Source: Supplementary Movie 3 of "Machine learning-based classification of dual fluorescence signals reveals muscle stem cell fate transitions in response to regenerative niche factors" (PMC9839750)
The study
The authors isolate muscle stem cells (MuSCs) from hind limbs of Pax7-eGFP mice, infect them with a lentiviral myogenin-promoter mCherry reporter, seed them at about one cell per 300 µm hydrogel microwell (12 kPa, laminin-coated bottom), and track each clone by time lapse with vehicle, prostaglandin E2 (PGE2) or Oncostatin M (OSM).

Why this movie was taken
It is cited where the treatments are compared. Single panel: brightfield view of one microwell (the large circular outline). Treatment is not labelled; file order and text suggest OSM (100 ng/mL), but this is unsure. eGFP (green) reports Pax7 (stemness) and mCherry (red) reports myogenin (commitment); whether either is overlaid here is unsure. Acquisition: brightfield every 5 min, fluorescence every 20 min, for 72 h; it is not stated whether the movie covers all of this. No clock or scale bar is visible; the well diameter gives the scale.

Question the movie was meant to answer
How do a single MuSC and any progeny behave over time in this condition, in division, survival, movement and reporter signal?

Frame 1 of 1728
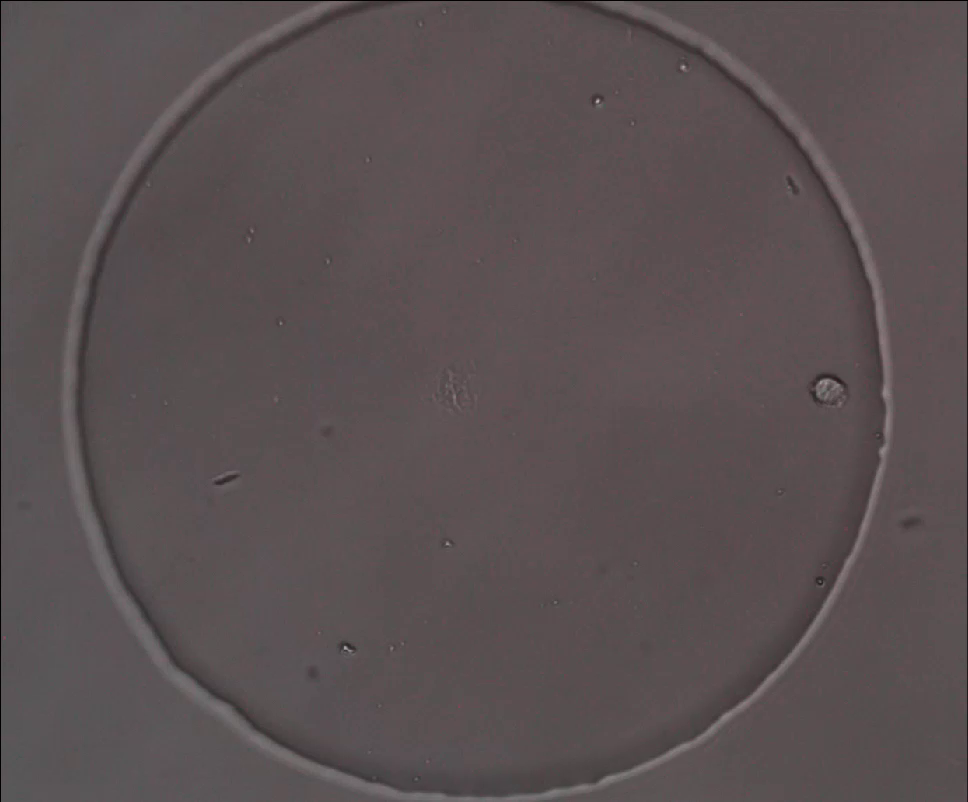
The system is a single muscle stem cell, probably the only living cell in its hydrogel well, resting on a laminin-coated floor about as stiff as muscle. In muscle, MuSCs sit quiescent between the fibre and its laminin-rich basal lamina, held there by integrins and marked by Pax7. Injury signals, or isolation itself, push them to enlarge, re-enter the cell cycle, migrate and divide. Daughters can keep Pax7 or switch on myogenin, which drives cell-cycle exit and fusion. PGE2 is known to promote MuSC expansion, whereas OSM, signalling through gp130 and STAT3, has been linked to quiescence; this well may be OSM-treated, but that is not confirmed. Isolating one founder lets the experiment trace every division, death and commitment to one cell, without contact from unrelated neighbours.

The founder is now round and granular, about 14 µm across judged from the 300 µm well, and lies close to the wall. It has no lamella or long protrusion, so it is not yet spread or polarised for crawling, although it may already be loosely attached. That size suggests it has already begun to grow beyond the small quiescent state. Neither Pax7-eGFP nor myogenin-mCherry is evident, but without a confirmed overlay this says nothing about its fate. The much smaller specks are probably debris.

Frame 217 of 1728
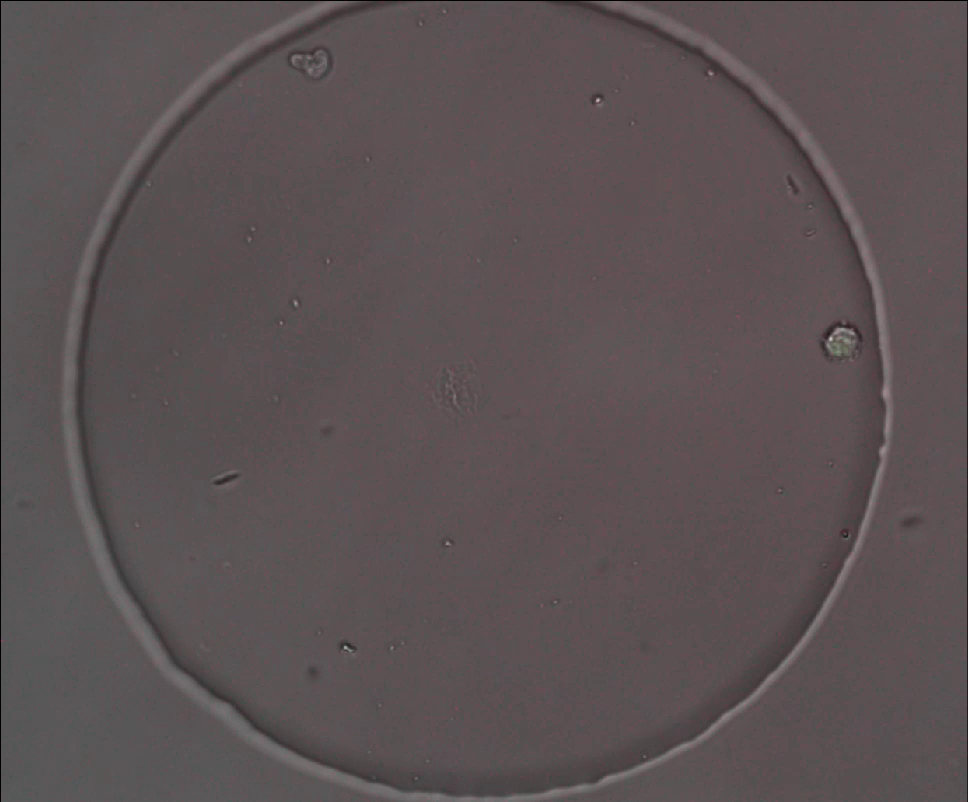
The founder stays a single, undivided MuSC. It has become mobile while remaining round: it reaches the wall, lingers against it, shifts about 40 µm along it, then returns partway and sits just inside. Size holds near 14 µm, with small knobs along its edge and at one point a short projection toward the wall. This fits weakly adherent, bleb-like crawling better than lamella-driven migration, though passive rolling of a loosely held cell could contribute. Fluorescence recurs every eighth frame, so if that is the stated 20 min step the movie runs 72 h and this is about 9 h. In myofibre cultures, first divisions were seen at any time from 24 to 48 h after harvest [PMC3157006], so an undivided cell is not surprising.

Fluorescence is evidently overlaid in some frames, correcting my earlier caution. Faint Pax7-eGFP within the cell supports retained stem identity; no myogenin-mCherry stands out above the diffuse background haze.

A lobed, cell-sized body has newly appeared by the far wall, out of focus at first as if settling from above. The founder remains intact over 200 µm away, so this is probably a drifted-in cell or clump, not a daughter, and it could complicate clonal tracking.

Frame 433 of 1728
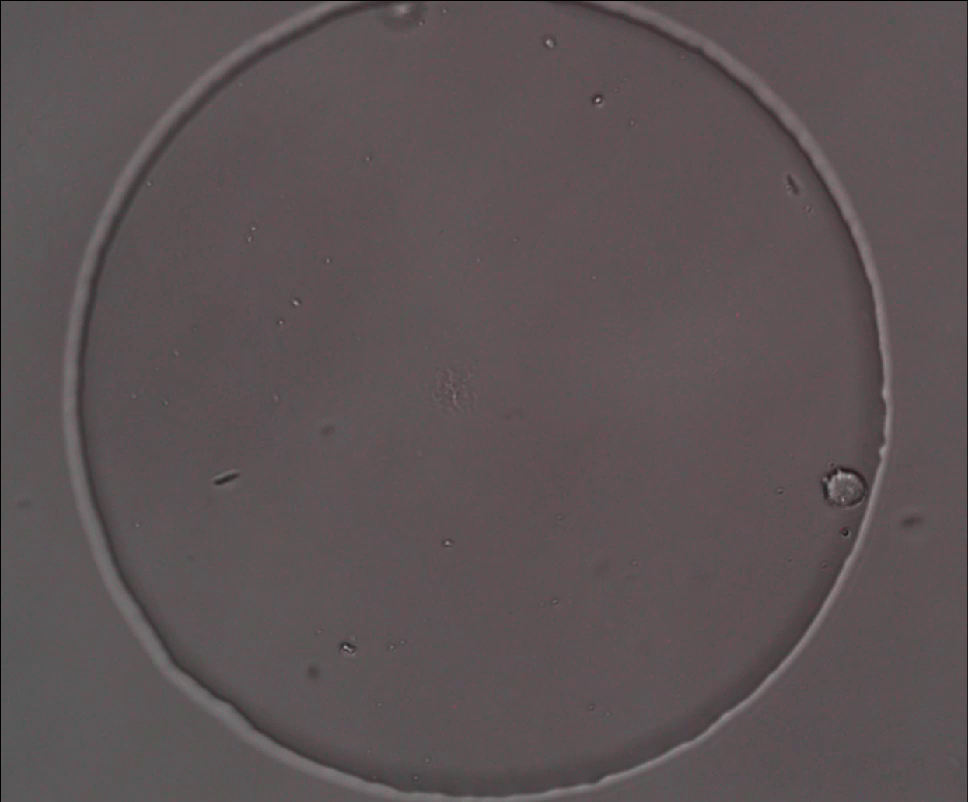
The founder is still a single, undivided MuSC that alternates between moving and pausing. It shifts about 30 µm along the wall, stays within roughly 10 µm of one site for most of the interval, then moves another 20-25 µm in the same direction. Small knobs come and go around its edge while the body stays round, which supports cortical blebbing with weak adhesion; the long pause suggests transient anchorage to floor or wall. Its diameter may have risen from 14 to 15-16 µm, consistent with growth before S phase, but this is close to measurement error. At about 18 h, no division is still unremarkable.

Pax7-eGFP is visible again partway through. Its absence now is not evidence of loss, since it was also absent earlier and returned. Myogenin-mCherry remains undetected.

The second body shows changing lobed outlines, reverses direction along the far wall and now blurs at the edge of view, probably having lifted off the floor. A loose clump or dying cell tumbling in the medium would look the same, so neither its outline nor its movement shows that it is alive, and its identity is unknown.

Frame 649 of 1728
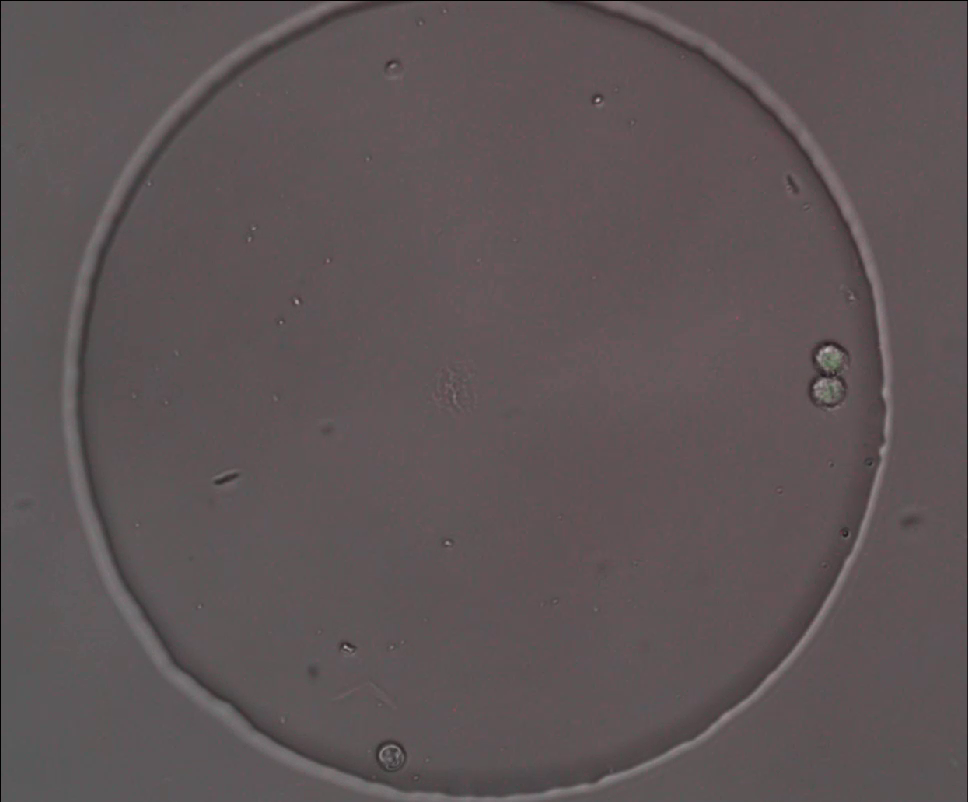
The founder has re-entered the cell cycle and completed its first division, giving a clone of two. It becomes smooth and round, then splits into a joined pair between about 20.7 and 20.9 h. The daughters are similar in size, each about 12-13 µm, so together they roughly match the founder's volume, as expected for an equal split. The unrelated second body is visible across the well throughout, which argues against two cells simply meeting.

The sisters stay together for some 6 h while their shared axis swings relative to the wall. Their contact flattens, then narrows, probably through cell-cell adhesion and cortical activity while grip on laminin remains weak.

Pax7-eGFP is hard to detect in the founder and the new pair from about 18 to 26 h, then marks both sisters without evident myogenin-mCherry. Its return fits shared stem identity, but stable eGFP inherited from the founder would look the same, and focus or detection could explain the dip. If this is OSM, it did not block this division.

The second body floats down the far side, settles as a smooth ring of about 11 µm, then wanders along the opposite wall; its path exceeds 350 µm without spreading or detectable Pax7-eGFP.

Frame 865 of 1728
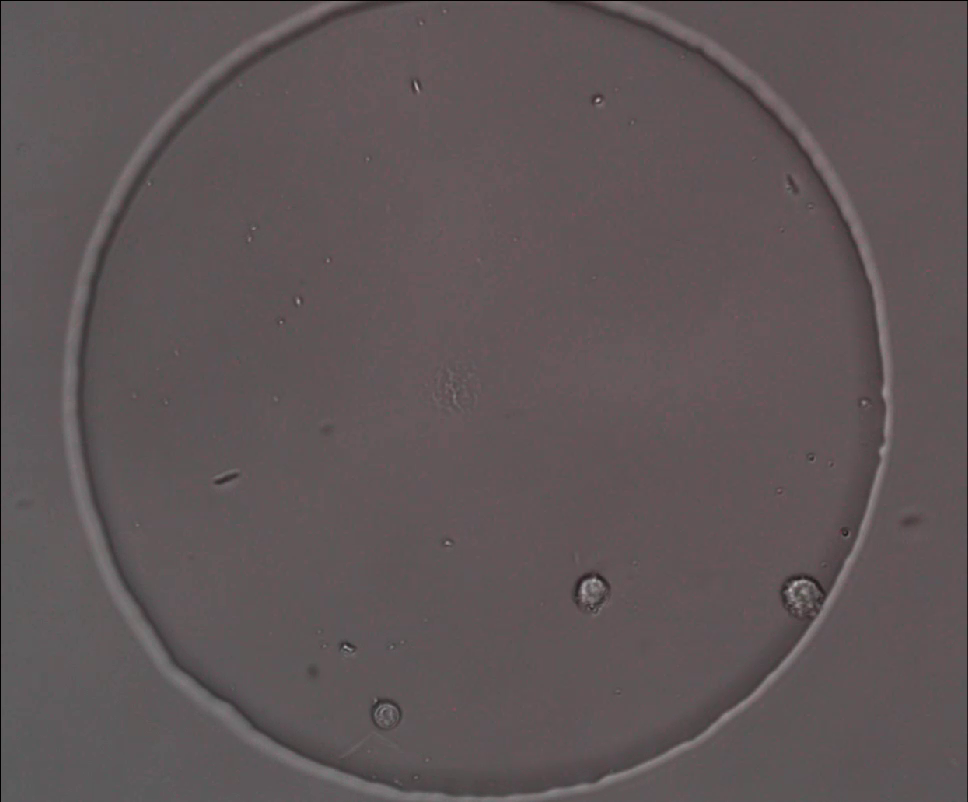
The sister cells leave the wall together, then break contact and become two independently moving cells. Still joined, they travel about 65 µm into the well between roughly 28.5 and 30 h. Their contact then narrows and is lost at about 32.1 h, some 11 h after birth; both briefly put out thin processes as they part, and by 33 h they lie about 70 µm apart. One cell covers at least 100 µm in that 1.5 h and then follows the wall, while the other moves across the open floor and partly doubles back. Apart from those brief processes, both stay round with knobbly edges. Fast bleb-based crawling with weak laminin adhesion would explain this, and the diverging paths make simple fluid drift less likely.

The wall-side daughter is now about 16 µm across and its sister about 13 µm, so they have probably grown unequally since division. Neither has divided again about 15 h later, though both survive.

Pax7-eGFP marks both sisters at 30 h. At 33 h it is still visible in the smaller one but not in the larger, and it is not evident in either now, although fluorescence is overlaid. This could reflect lower reporter expression, focus or weak detection, so loss of stemness is unproven. Myogenin-mCherry remains undetected, giving no evidence of commitment.

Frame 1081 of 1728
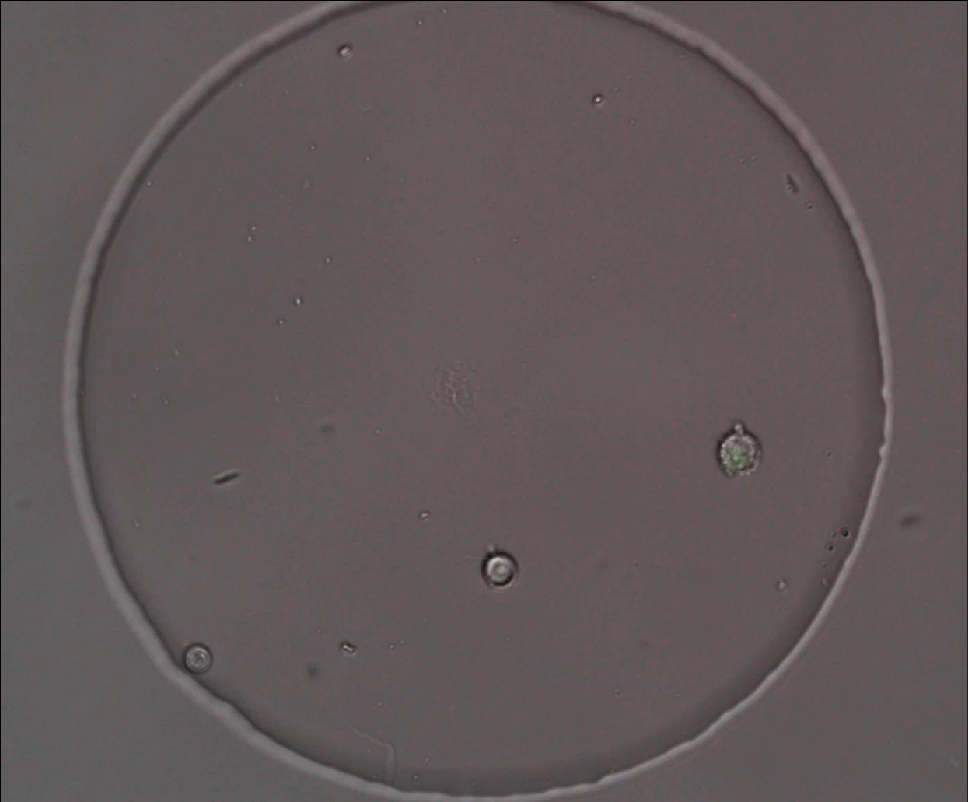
The two sisters are migrating actively and independently across the laminin floor, and neither divides or dies. This is about 45 h, some 24 h after their birth. Activated satellite cells on myofibres averaged 10 h between first and second divisions [PMC3157006], so a long G1 or a move toward quiescence is possible, and OSM, if present, could favour it.

The larger daughter leaves the wall, runs 50-60 µm per 1.5 h, returns to the wall, pauses there, then moves inward. Its sister is slower and doubles back. It briefly extends one thin process, then two opposed ones, before rounding up again. This revises my earlier emphasis on weak, bleb-based crawling: integrin-based adhesion probably forms and releases repeatedly.

Pax7-eGFP returns clearly in the larger daughter and stays detectable, so its absence nine hours ago was not lasting loss. It also reappears repeatedly in the sister, usually more weakly. The fluorescence haze is fainter toward the side and bottom of the well where the sister moves, so uneven illumination or display could account for the difference, and unequal fate is unproven. Myogenin-mCherry remains undetected in both.

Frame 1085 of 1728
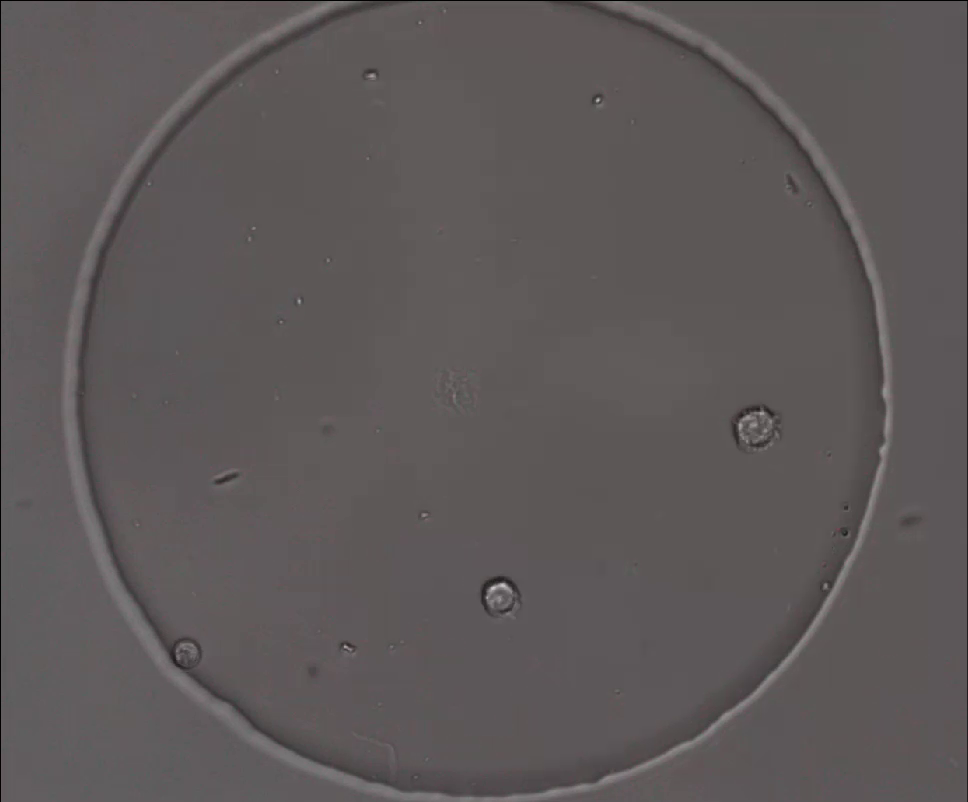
Both sisters keep moving without dividing or dying. Over about 10 min, each shifts roughly 11 µm, the larger one toward the nearest wall and its sister away from it, also toward the well edge. The larger cell makes its move by mid-interval and then holds nearly still, which fits bursts of motility separated by pauses. Both lose the knob on their upper margin; the larger now has a finely ruffled rim, and the sister has a small projection on its advancing side. Such turnover probably reflects actomyosin blebbing and short-lived contacts with laminin. A loose speck moves a similar distance, so passive drift may contribute, although the sisters' opposite directions argue against one uniform flow.

Pax7-eGFP disappears together with the diffuse mCherry-channel haze because the fluorescence overlay is missing between its scheduled frames; neither stemness nor commitment can be judged here.

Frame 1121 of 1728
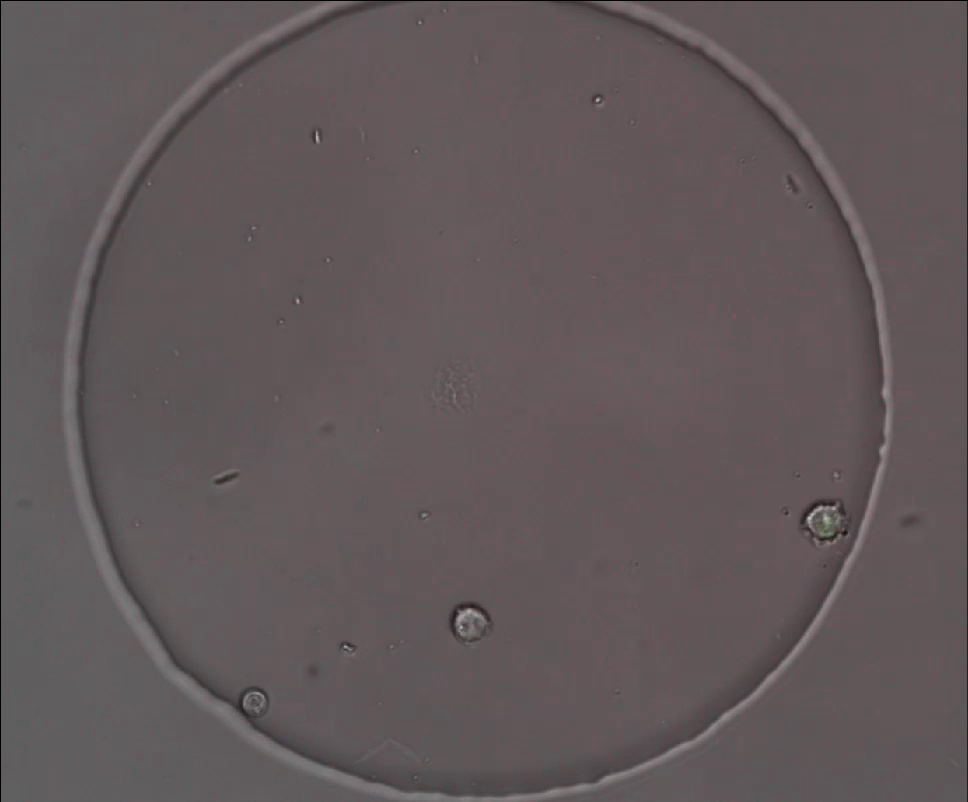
The two sister cells keep crawling separately in short, turning runs, with neither division nor death over about 1.5 h (to about 47 h). The larger advances toward the wall, briefly backs off, presses against it, then leaves alongside it. Its path of at least 85 µm gives a net shift of only about 45 µm. Its sister reverses twice and ends about 15 µm from its start.

The larger cell's margin alternates between smooth and densely knobbed, while the sister forms a brief tapered projection opposite its next run and rounds up again. Repeated cortical blebbing with short-lived adhesion would explain this.

Pax7-eGFP appears in the larger cell at each return of the fluorescence overlay, so the gaps between are not loss of expression. In those same frames the sister is at most faintly positive. That does not establish unequal reporter levels, because the overlay haze is also weaker on the sister's side of the well and focus or detection threshold could contribute. Neither cell shows localised myogenin-mCherry. The unrelated second body travels about 30 µm along the opposite wall.

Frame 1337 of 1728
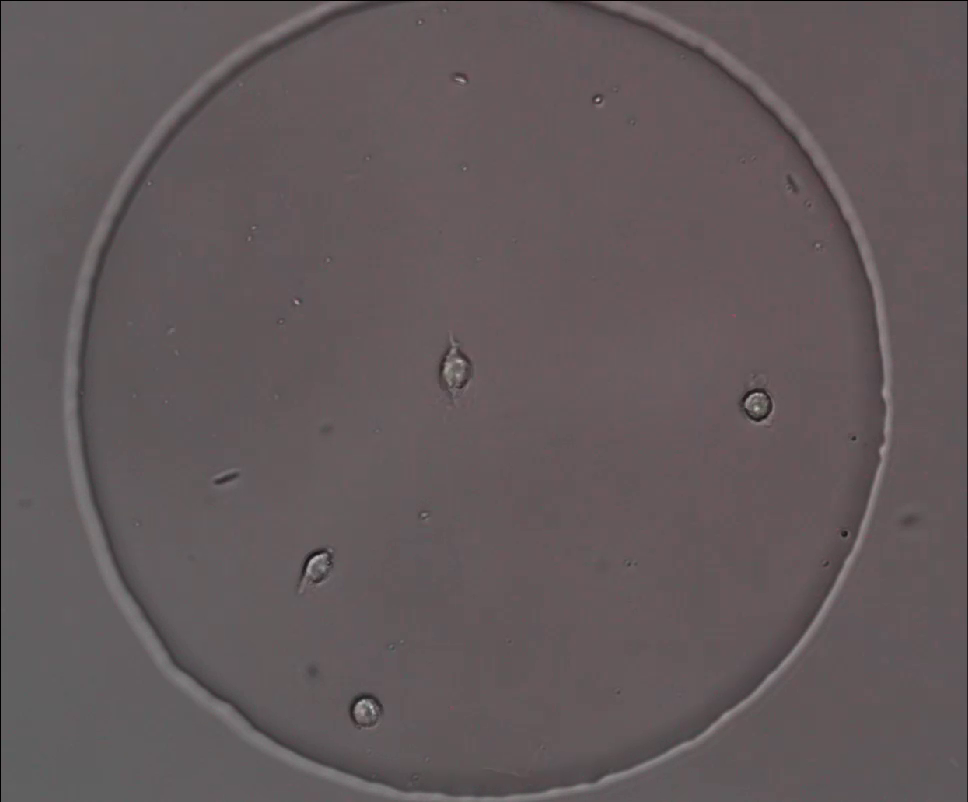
Both sisters have now completed a second division, so the clone has grown from two cells to four. The larger sister turns smooth and round and divides at about 48.1 h; the other rounds up and divides at about 49.1 h. Their cycles therefore lasted about 27 and 28 h, which revises my earlier suggestion of a move toward quiescence. If OSM is present, it has not stopped division.

Each new pair stays joined for about 3-4 h, then separates at about 52 h, repeating the founder's pattern over a shorter time. All four cells stretch or round up at different moments, and in the lower-left pair both show tapered processes for a while, so the spindles probably mark passing grips on laminin rather than a lasting difference between daughters.

Pax7-eGFP marks both offspring of the larger sister clearly until about 40 min ago and is faint at best in this frame, which may be a flicker. The other pair shows no sustained signal, but it lies where the overlay haze is weak, so a lineage difference is not established. Localised myogenin-mCherry is still absent.

The unrelated body blurs and lifts off near the wall at about 54 h and vanishes. Just before and after this, the lower-left sisters are both in view beside each other and then part, so the lowest round cell is one of them and belongs to the clone.

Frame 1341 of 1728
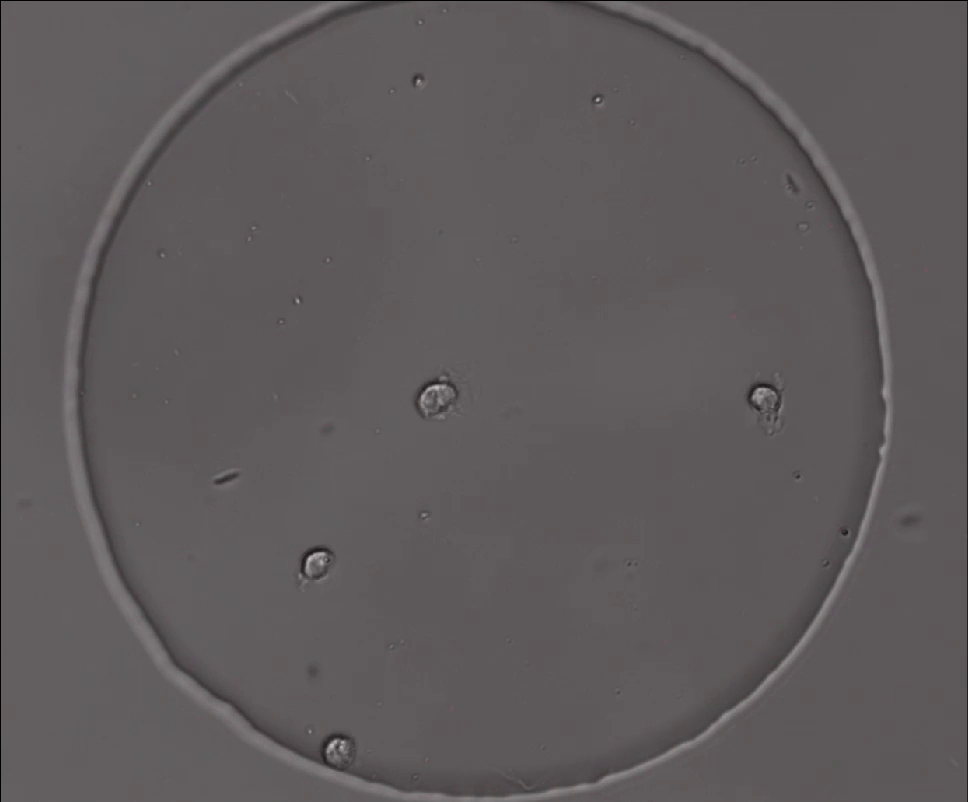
All four cells of the clone remain separate and undivided, and over about 10 min they rapidly remodel their edges. Both spindle-shaped cells lose their long tapered processes. The central one rounds up and shifts about 12 µm; the ragged texture beside it is not its own membrane but a floor patch that was visible before it arrived and is now partly uncovered. The cell sits on this patch, which may offer a different grip. The other spindle first moves some 5 µm toward its process, then returns as a rounder cell. The cell nearest the opposite wall, round before, pushes out a knobbly, veil-like protrusion of about 12 µm while its body barely moves. The lowest cell stays round and travels about 17 µm to the wall.

Within minutes the same cell can be spindle-shaped or round, so these are passing phases, probably of actomyosin contraction and adhesion turnover, and not evidence of differing fate. Loose specks drift too, but the cells' different paths argue against flow alone.

The fluorescence overlay is missing between its scheduled frames, so Pax7-eGFP and myogenin-mCherry cannot be judged.

